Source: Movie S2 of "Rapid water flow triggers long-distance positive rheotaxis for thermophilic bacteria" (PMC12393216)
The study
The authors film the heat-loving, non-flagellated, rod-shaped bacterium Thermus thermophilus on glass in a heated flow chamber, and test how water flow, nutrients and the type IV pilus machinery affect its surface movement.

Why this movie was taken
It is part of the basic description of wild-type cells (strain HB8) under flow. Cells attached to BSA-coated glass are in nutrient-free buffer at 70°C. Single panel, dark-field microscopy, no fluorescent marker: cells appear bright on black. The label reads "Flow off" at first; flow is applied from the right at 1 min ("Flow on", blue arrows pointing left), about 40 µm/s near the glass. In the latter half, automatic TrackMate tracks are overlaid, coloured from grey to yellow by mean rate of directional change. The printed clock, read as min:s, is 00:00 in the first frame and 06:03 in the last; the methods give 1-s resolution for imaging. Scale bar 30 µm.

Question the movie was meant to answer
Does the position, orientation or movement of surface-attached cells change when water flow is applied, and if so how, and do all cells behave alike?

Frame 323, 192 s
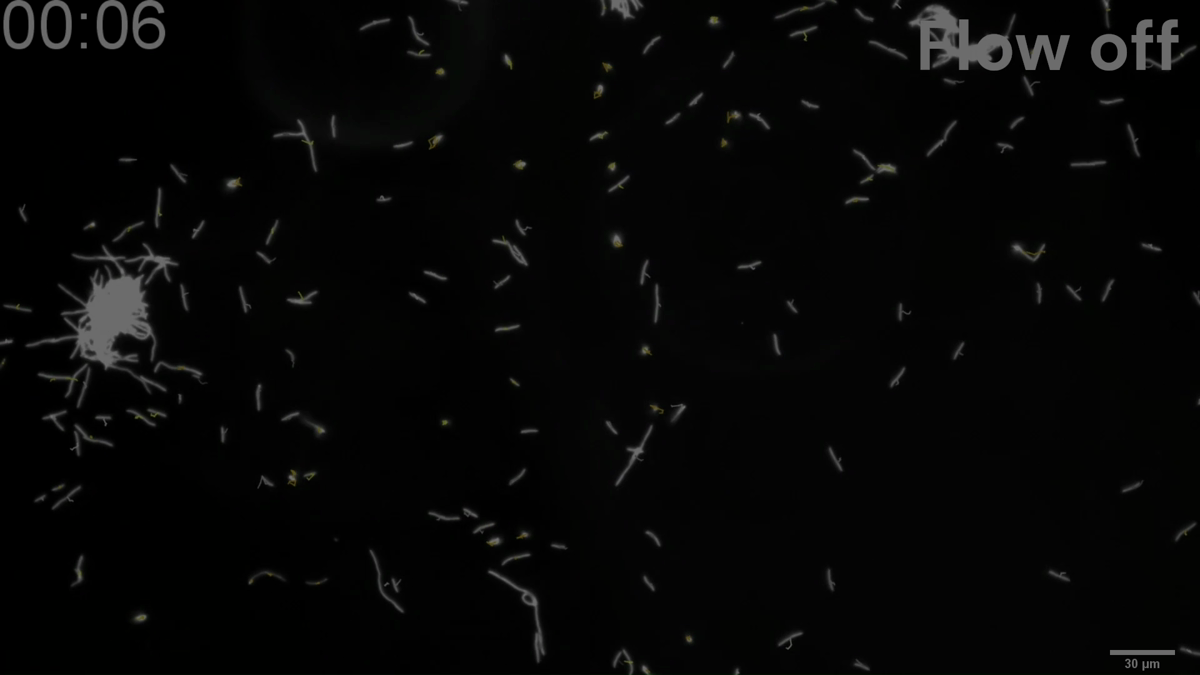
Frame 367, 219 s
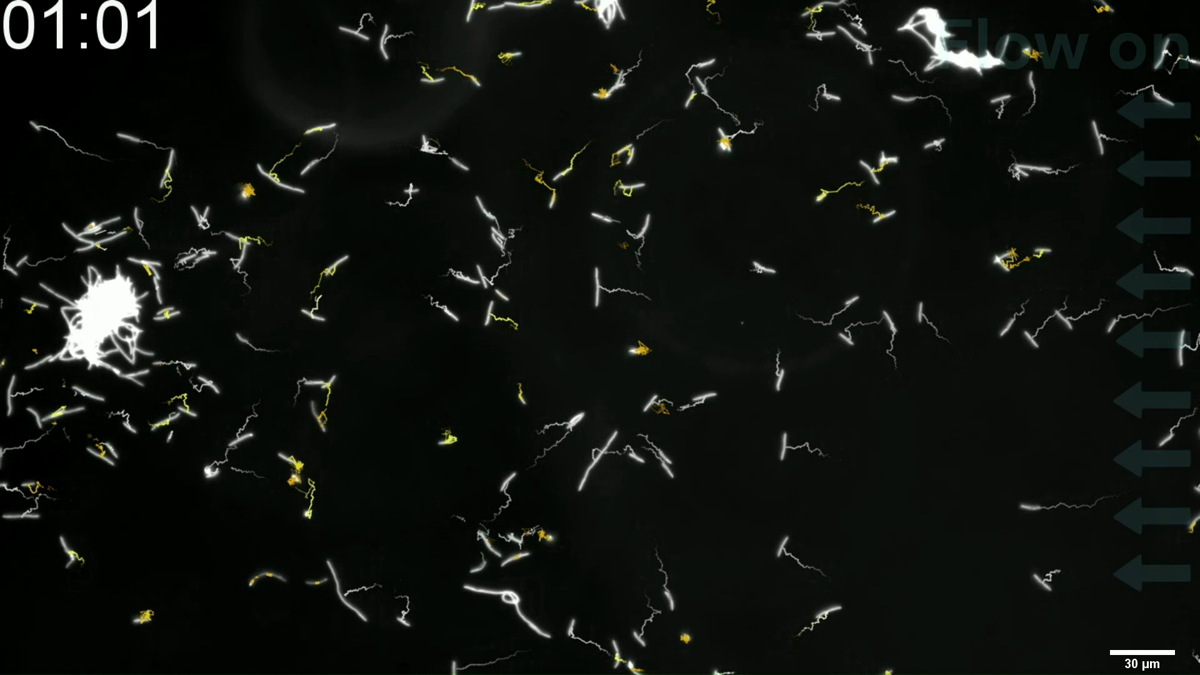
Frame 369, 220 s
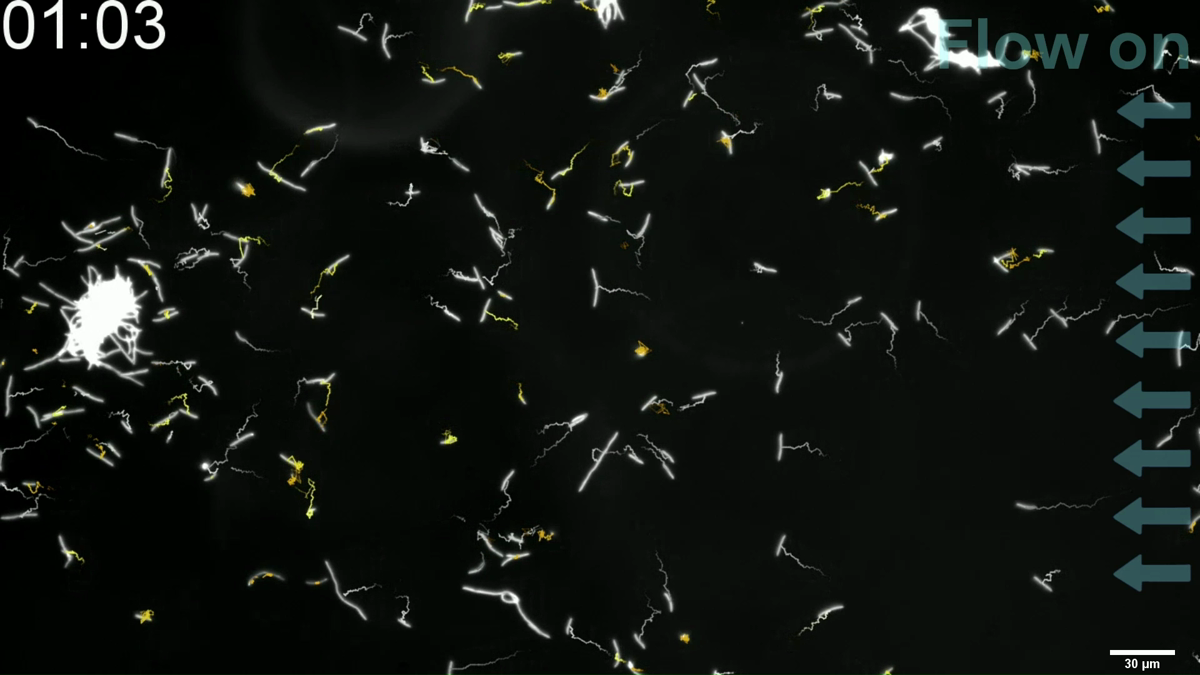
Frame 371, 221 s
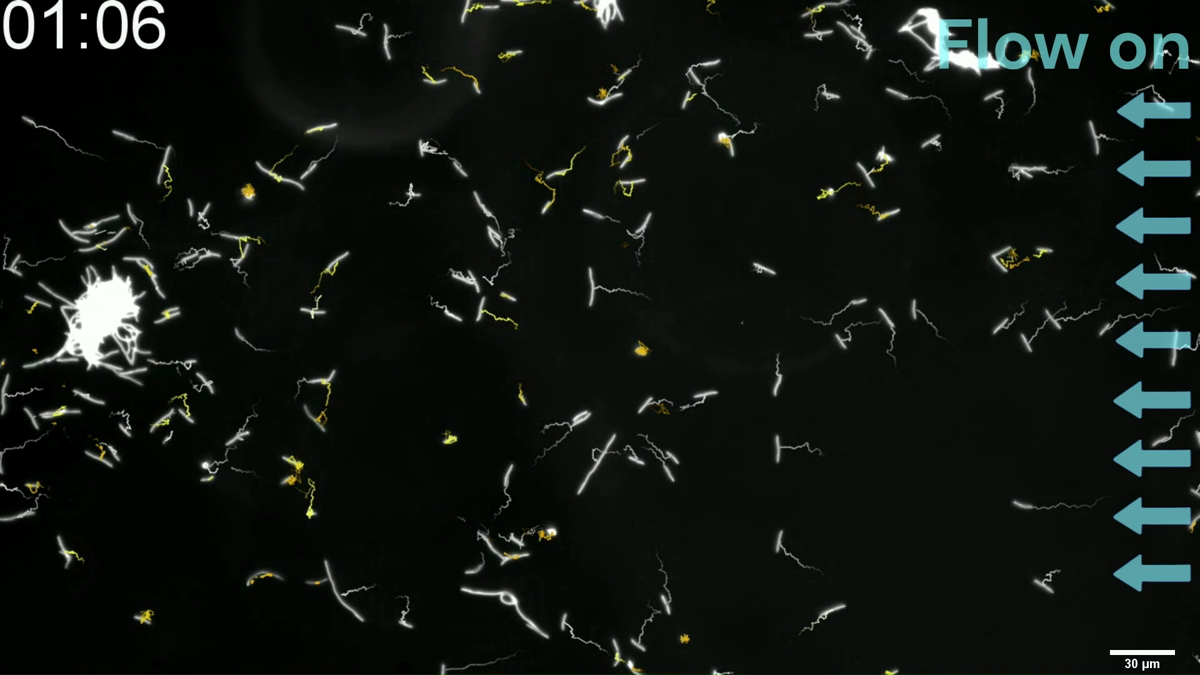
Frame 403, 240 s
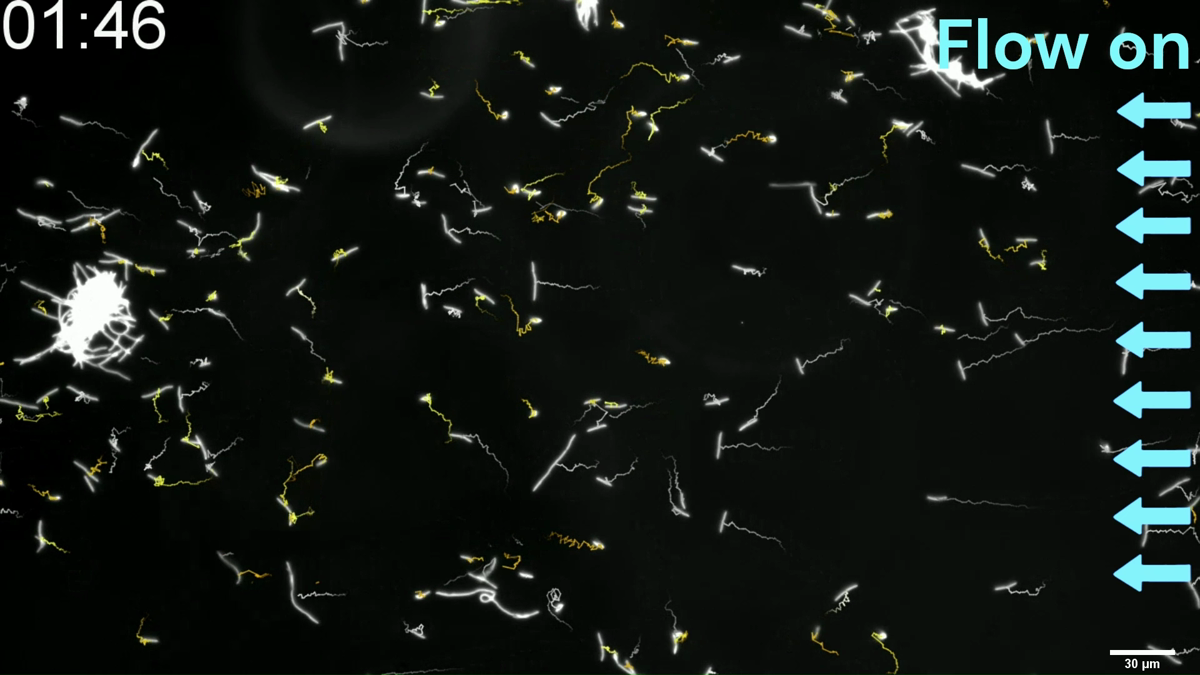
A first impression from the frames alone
Rods crawl broadside for tens of micrometres with almost no rotation. Seen: many flat rods leave tracks nearly at right angles to their long axis, forming a T with the body, in still buffer before any imposed drag. Two near mid-field cover about 25 µm this way. Known: twitching rods with polar pili are usually described as moving lengthwise or pivoting about a pole. Sustained sideways translation needs nearly balanced pulls at both ends, or pili emerging along the side. Inference: the two poles may be coordinated, or many fibres per pole may average out the differences. This gait is not explained by the background.

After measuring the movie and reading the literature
Some rods creep sideways, almost always downstream
In one recording, 8 of 50 moving flat Thermus rods crept mainly sideways (up to about 30 µm) before the pump was labelled on, all 8 toward the later downstream side, so a leftover current, not measured directly, probably biases ordinary pilus-driven crawling.

Two limits come first: the cause proposed here, a leftover current, could not be measured with tracers, and essentially one recording supports the finding. The only other nutrient-free wild-type field offered three usable stretches before flow, with mean motion not leftward.

Within that recording, some flat rods do travel sideways before the flow label. Movie S1 is the first minute of the same field at one-second steps. Of 50 flat-rod tracks that moved over 4 µm, 35 went lengthwise and eight sideways, the longest about 30 µm. It is real but not the common gait. Nor is rotation nearly absent: the four longest swept 26-81°, as lengthwise movers did.

The direction changes the reading. All eight went toward the side to which the pump later pushes, one only slightly. In ten-second stretches, 16 of 17 went left for rods across the coming flow (eight cells), but 6 of 11 for rods along it. Across-axis rods averaged about -0.24 µm/s in 'off' while along-axis rods averaged zero in S2, or slightly right in S1; neither fits leftward stage drift. Meanwhile 18 of 23 standing-cell tracks went right. Flat cells downstream and standing cells upstream is the paper's rheotaxis signature. Residual flow is the simplest inference, not a measurement. Flow onset roughly doubled the sideways speed, and broadside stretches rose from 19/71 to 69/108. That modest rise counts against simple drag unless the leftover flow was large.

Current alone is probably not enough: flat retraction-mutant cells stayed nearly still under flow, but only two ΔpilT2 rods lay across it, and mutants may stick harder. Starved state may matter, since nutrient-rich rods hardly showed it: one of 29 stretches off, one of 111 on. The suggestion that poles are specially coordinated is unsupported at this time resolution (correlations 0.02-0.24, against 0.15 in lengthwise movers). Averaging over many fibres remains possible, and pili along the flank were not tested.

The paper reports downstream motion of horizontal cells and pili at both poles, but I found no analysis of travel relative to body axis, and it calls the flow-off state random; its pooled flow-off curve leans slightly left. Sideways pilus-driven travel of a rod attached at both poles is already shown in Thermosynechococcus, where light sets direction. The Thermus case is a new instance with flow as the likely cue. The decisive test is sealed-chamber wild type with tracer beads: broadside travel should become two-sided or rare.

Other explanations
1. Intrinsic broadside gait, no flow: about 0.15. Against: 16/17 left for across-axis rods (8 cells); pole steps not specially coordinated, perpendicular correlation 0.02, 0.20, 0.24 at 1, 3, 5 s in broadside windows against 0.15 in axial. For: 11 broadside windows in along-axis rods split 6/5, so some sideways movement is unbiased.

2. Passive drag, pili irrelevant: about 0.08. Against: flat pilT-mutant rods averaged at most 0.006 µm/s along the flow in every class under flow, 0 broadside windows; but only 2 ΔpilT2 cells lay across it and mutants may simply stick harder. Not excluded.

3. Stage drift or tracking artefact: about 0.03. Along-axis rods do not drift left during 'off' in three measurements; my segmentation is independent of the overlay. No immobile fiducial was used; clump shifts are invalid because clumps contain moving cells.

4. Another left-right cue (heat or chemical gradient) or chance bias in 8 cells: about 0.09. The paper says a conventional chemotaxis gene set is lacking; the movie cannot exclude it.

5. Pili along the flank: not tested. The paper's text places pili at both poles.

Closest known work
PMC9090330 (opened in passages), nearest: rod-shaped Thermosynechococcus vulcanus, pili at both poles; single cells attached at both poles move directionally with the long axis perpendicular to the light axis, that is sideways, with pili active on one side within each pole. Same: broadside directed travel of a type IV pilus rod. Differs: another phylum, light as cue. Left as new: the same gait in Thermus, with direction tied to (probable) flow.

PMC12393216 (source, opened in passages): downstream motion of horizontal cells, polar pili, motor mutants; no broadside analysis found.

PMC12024867: opened by keyword only, no match. PMC6787227 and PMC5385500: abstract opening only. PMC4832360: abstract only, 'train-like' motion along the chain axis, the opposite case.

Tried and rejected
Coordinated poles: step correlations in broadside windows not clearly above axial. Stage drift: along-axis rods do not drift left during 'off'. Free particles as flow tracers: only dim smears, no speed; inconclusive. Clump registration: invalid fiducial. S6, S10 unsuitable. S5 wild type: too few across-axis rods, mean drift not leftward. First S1 linking discarded because each image is repeated four times.

